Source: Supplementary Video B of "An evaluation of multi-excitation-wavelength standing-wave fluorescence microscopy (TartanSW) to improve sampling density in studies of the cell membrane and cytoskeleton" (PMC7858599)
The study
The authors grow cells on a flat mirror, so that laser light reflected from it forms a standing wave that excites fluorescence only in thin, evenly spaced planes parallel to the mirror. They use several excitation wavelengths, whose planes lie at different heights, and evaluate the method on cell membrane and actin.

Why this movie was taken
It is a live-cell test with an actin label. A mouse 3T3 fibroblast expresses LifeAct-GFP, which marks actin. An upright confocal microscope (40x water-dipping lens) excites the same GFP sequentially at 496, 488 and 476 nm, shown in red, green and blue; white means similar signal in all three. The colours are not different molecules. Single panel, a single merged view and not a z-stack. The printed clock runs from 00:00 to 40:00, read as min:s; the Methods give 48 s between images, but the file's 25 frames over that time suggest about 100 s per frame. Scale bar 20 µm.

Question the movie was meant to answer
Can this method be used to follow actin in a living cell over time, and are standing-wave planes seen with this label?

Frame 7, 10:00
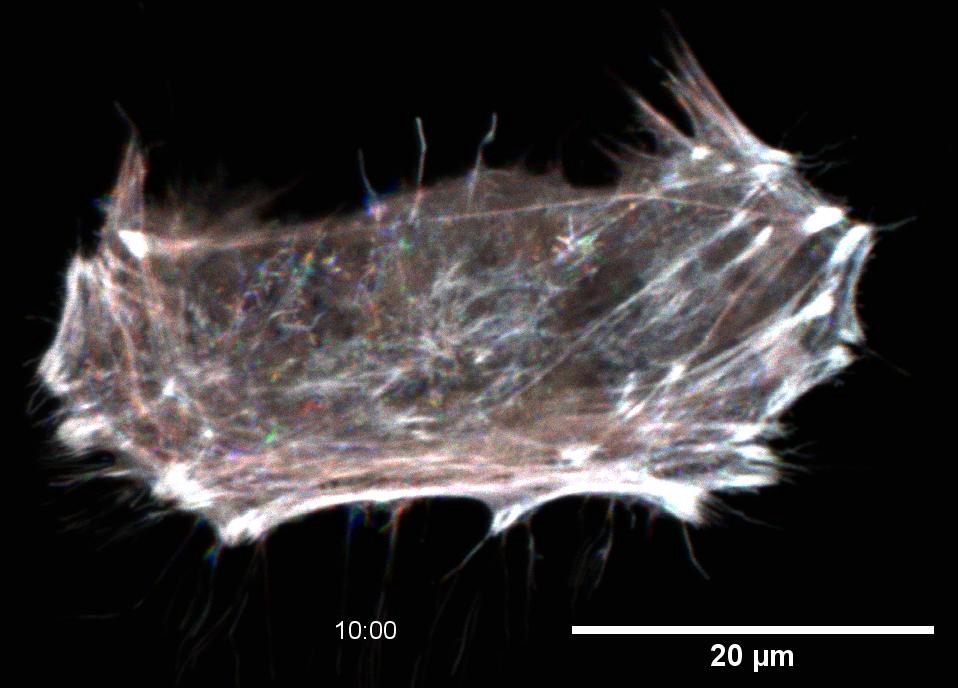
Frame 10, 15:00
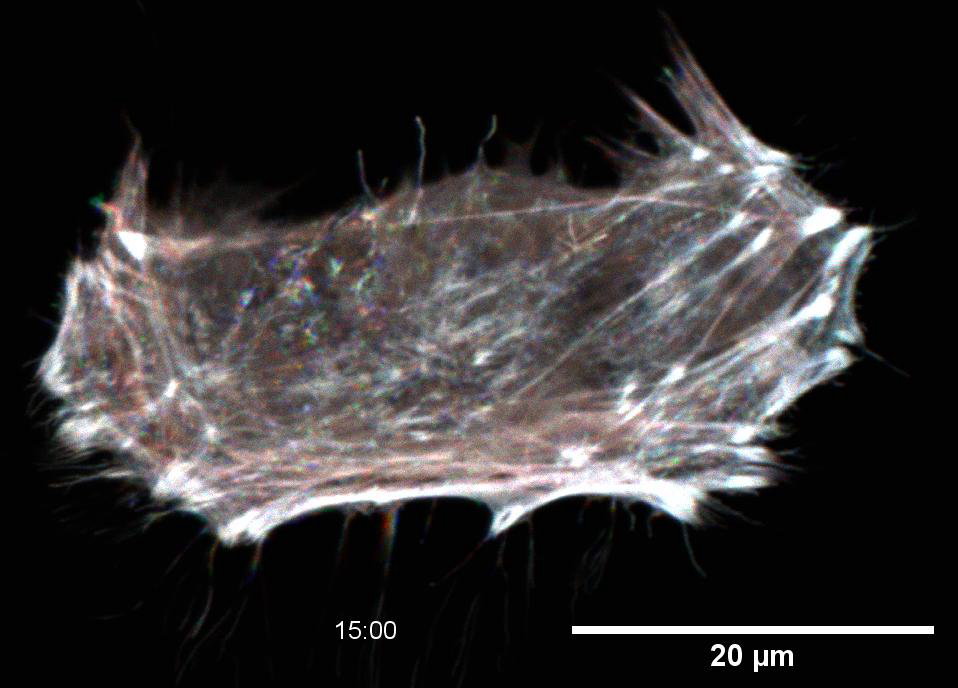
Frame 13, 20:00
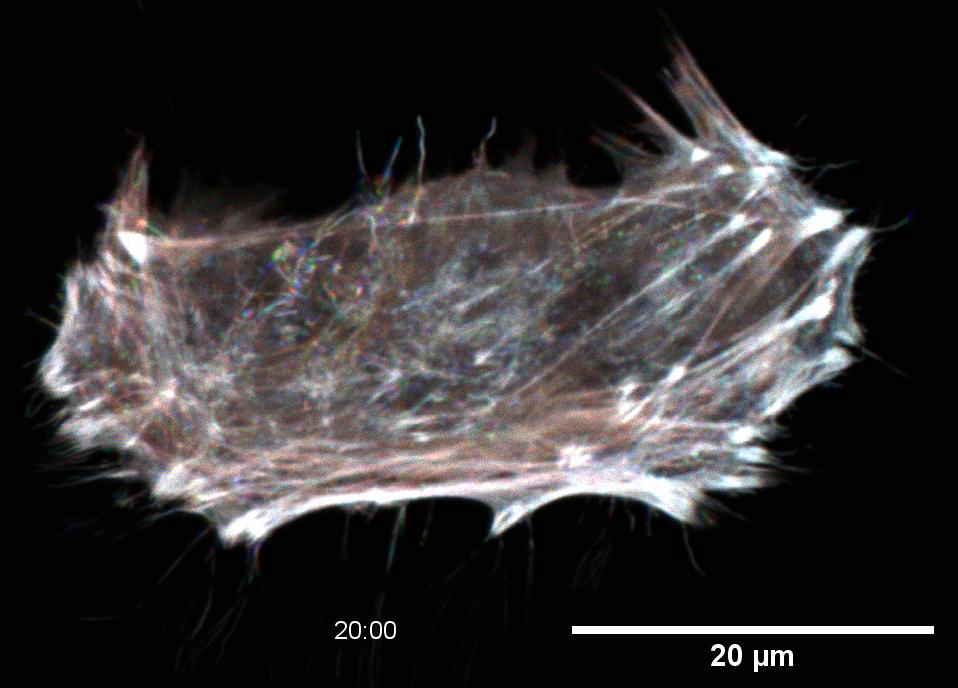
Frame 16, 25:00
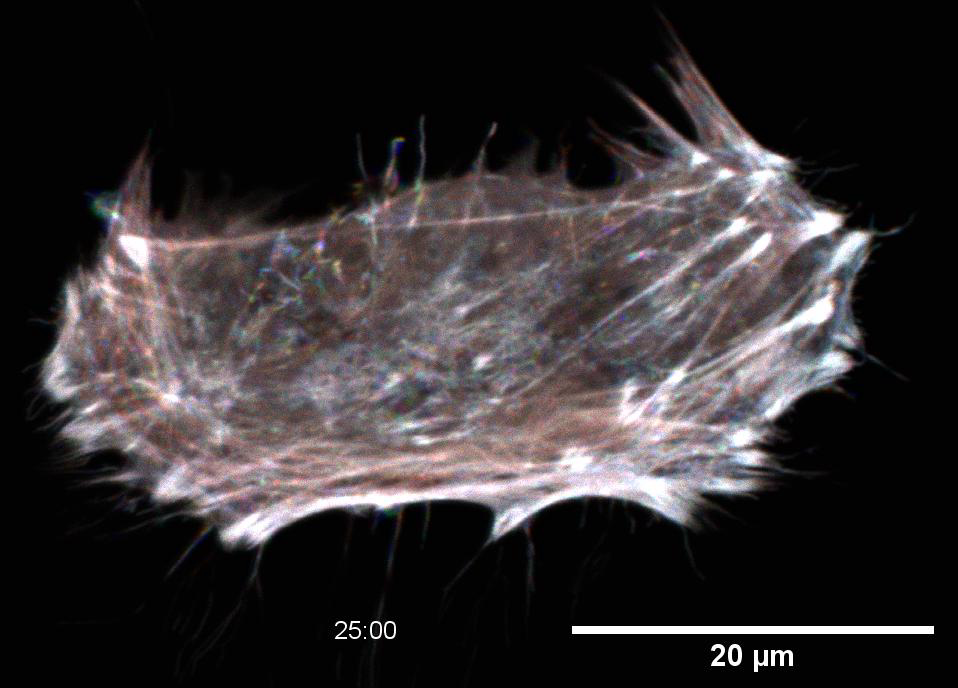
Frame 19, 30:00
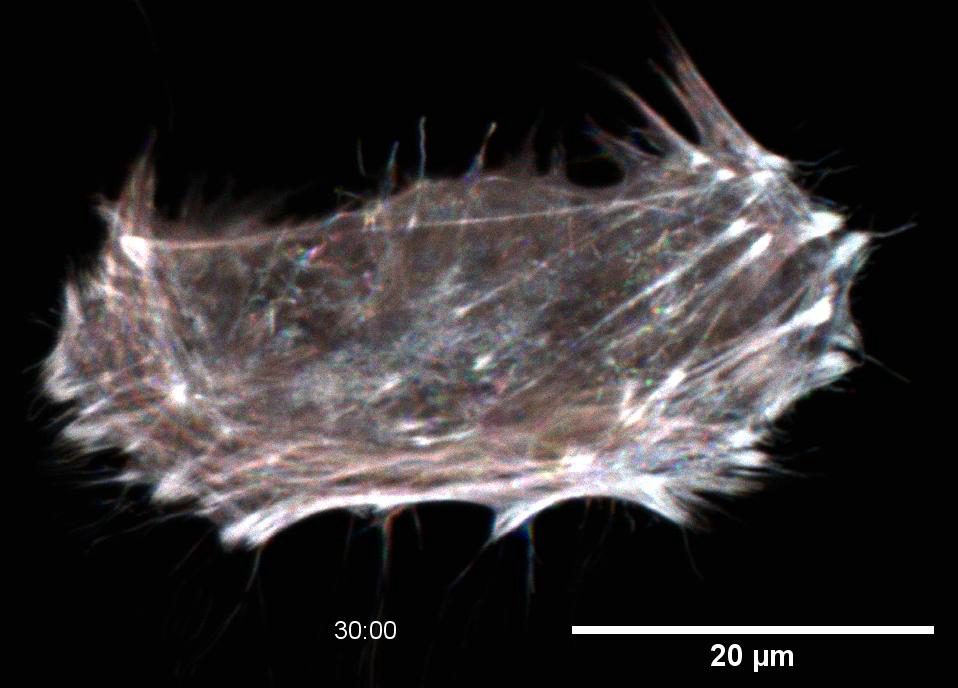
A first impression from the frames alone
A second junction drifts inward with the node, and probably starts earlier. Seen in frames: a smaller junction bordering the polygonal patch is distinct at frames 7-9. It can be followed, with less certainty in the middle of the movie, to a position roughly 2 µm farther inward at frame 25. It already seems displaced by frames 13-16, before the main node clearly moves. A small bright bar beside the main node, visible from about frame 18, also keeps nearly the same offset as the node moves. The notes follow only the main node. Inference: several junctions moving together favour inward flow or contraction of a connected network over one sliding adhesion, and an earlier inner junction would suggest that the pull comes from the cell-centre side.

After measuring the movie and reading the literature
Linked actin junctions drift inward, then speed up
In one fibroblast, a small bright actin crossing near one end drifts slowly towards the cell centre for about 25 minutes while a larger crossing beside it makes little inward progress, and then both are carried inward together with the meshwork around them.

Fibroblast actin bundles meet at bright junctions. In this one LifeAct-GFP cell the first reader thought a second junction, J2, moved inward with the main node and perhaps earlier.

Cause cannot be tested here: nothing marks adhesions or myosin, and there is one cell and one event.

The motion is real. J2 is one object in 25 of 25 frames. It moves 1.38 µm inward in 40 min, 1.22 µm from frame 7, less than the reader's 2 µm. By frame 16 it had advanced 0.59 µm and the node 0.13 µm, although the node also slid sideways by about 0.2 µm. Both then move at 2.5-2.8 px per frame, with one fitted break at frame 15.5, and stay 2.0 µm apart.

The surroundings move too. Of bright spots in this region that track back to their start, 11 of 19 move inward early and 21 of 21 late; of 13 followed throughout, 11 are clearly faster late. The far end of the cell moves the opposite way, so this is not stage drift. A field shift at frames 14-16 lies close to the break, but is almost purely vertical and follows the earliest onsets. The three excitation colours give one track, so actin moves, not a standing-wave plane.

The reader's first inference, flow or contraction of a connected network over one sliding adhesion, is well supported. The second, a pull from the cell-centre side, is not: an edge-side junction and the edge mesh move as early as J2, while most of the mesh just inward is still. One inner spot that does move early speaks the other way. Nor is the node a unique laggard: 6 of 13 full tracks are slow early.

The step-up coincides with loss of actin from the dense corner. I first read this as an anchor giving way. A check weakens that: of seven dimming peripheral sites, only the two beside this event show a clear speed-up, and a right-hand site dimming just as strongly, with its largest drop at the same frame, shows none. A local rise in contractility is at least as likely.

The paper says only that anti-nodal planes on the left move; no figure or supplement opened shows this experiment. Coherent, accelerating inward flow of connected actin is known after RhoA activation in fibroblasts. What remains is a small, spontaneous, slow instance in which neighbouring junctions first advance unequally and then together.

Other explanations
1. One sliding adhesion with passive surroundings: against, J2 advanced 0.59 µm while the node advanced 0.13 µm, and a patch several µm wide flows. 0.05.
2. Local rise in contractility around or inward of J2 as cause of the step-up: for, the x 250-310 mesh goes -0.06 -> 1.64 px/frame from frame 13, no later than J2, and dimming elsewhere does not bring a step-up. Against: nothing labels myosin. 0.5 as cause of the step-up.
3. Stage or focus disturbance at frames 14-16: against, it is nearly all in y, speed stays high for 9 more frames, zone onsets precede it and the right end does not change. Its closeness to the fitted break (15.5) counts for it. 0.07.
4. Moving standing-wave plane (the paper's wording for this side): against, all three wavelengths give the same track and the colour ratio does not cycle. 0.03.
5. Different crossings joined by eye: excluded for J2 by identical two-way tracks. <0.02.
6. Whole-end rigid retraction: partly true, since late motion is shared, but the left edge at y 380 moves only about 8-9 px in 25 frames against 41 for J2, so the end is strained. As the whole story 0.1.

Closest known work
NEAREST: PMC5477492 (opened by passages). Local RhoA activation in fibroblasts makes cytoskeletal puncta along stress fibres move together toward the activated zone, speeding from about 1 to >3 nm/s; modelled as a connected viscoelastic contractile network. Same: coherent flow of connected actin toward a zone with a two- to threefold step-up. Differs: induced, myosin-labelled, several cells, faster; here spontaneous, 1 cell, about 0.37 -> 0.94 nm/s. Left as new: only the observation that neighbouring junctions can advance unequally for about 25 min and then share one speed.
PMC12642665 (preprint, opened by passages): increased retrograde flow coupled to edge retraction tugs mature adhesions and triggers their disassembly. Same: faster flow beside a dimming peripheral structure. Differs: adhesion-focused, and flow causes loss rather than the reverse.
PMC11217342 (opened by passages): actin and myosin build up near an adhesion, which then slides centripetally and disassembles. Same: our node brightens 160 -> 238 (partly saturated) and moves inward. Differs: optogenetic, marked adhesions.
PMC4714978 (opened by passages): arcs joined to dorsal fibres form a net that flows centripetally. Differs: U2OS cells, arc fusion.
PMC7877910, PMC5708734: abstracts only.

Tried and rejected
Anchor release at the dense corner as the favoured trigger: tested against 6 other dimming sites and downgraded, because 4 of 4 right-hand sites dim without a speed-up. The node as the single laggard: withdrawn, 6 of 13 full tracks are slow early. Inward-to-outward onset wave: not claimed, since onsets mostly differ by one frame and windows overlap. J2 leading the node in the later acceleration: not found by cross-correlation (best lag 0, r=0.81), though zone onsets differ by one frame. Phase correlation on small windows jumped between features. The dense-corner peak, proposed as the fixed reference, wanders as the corner dims, and the bright spur moves 0.42 µm, so no perfect fixed reference exists. Bar positions before frame 17 rejected. Two spots of 13 do not speed up clearly (1.20 -> 0.91; 1.38 -> 1.45). A check failed on a library argument.

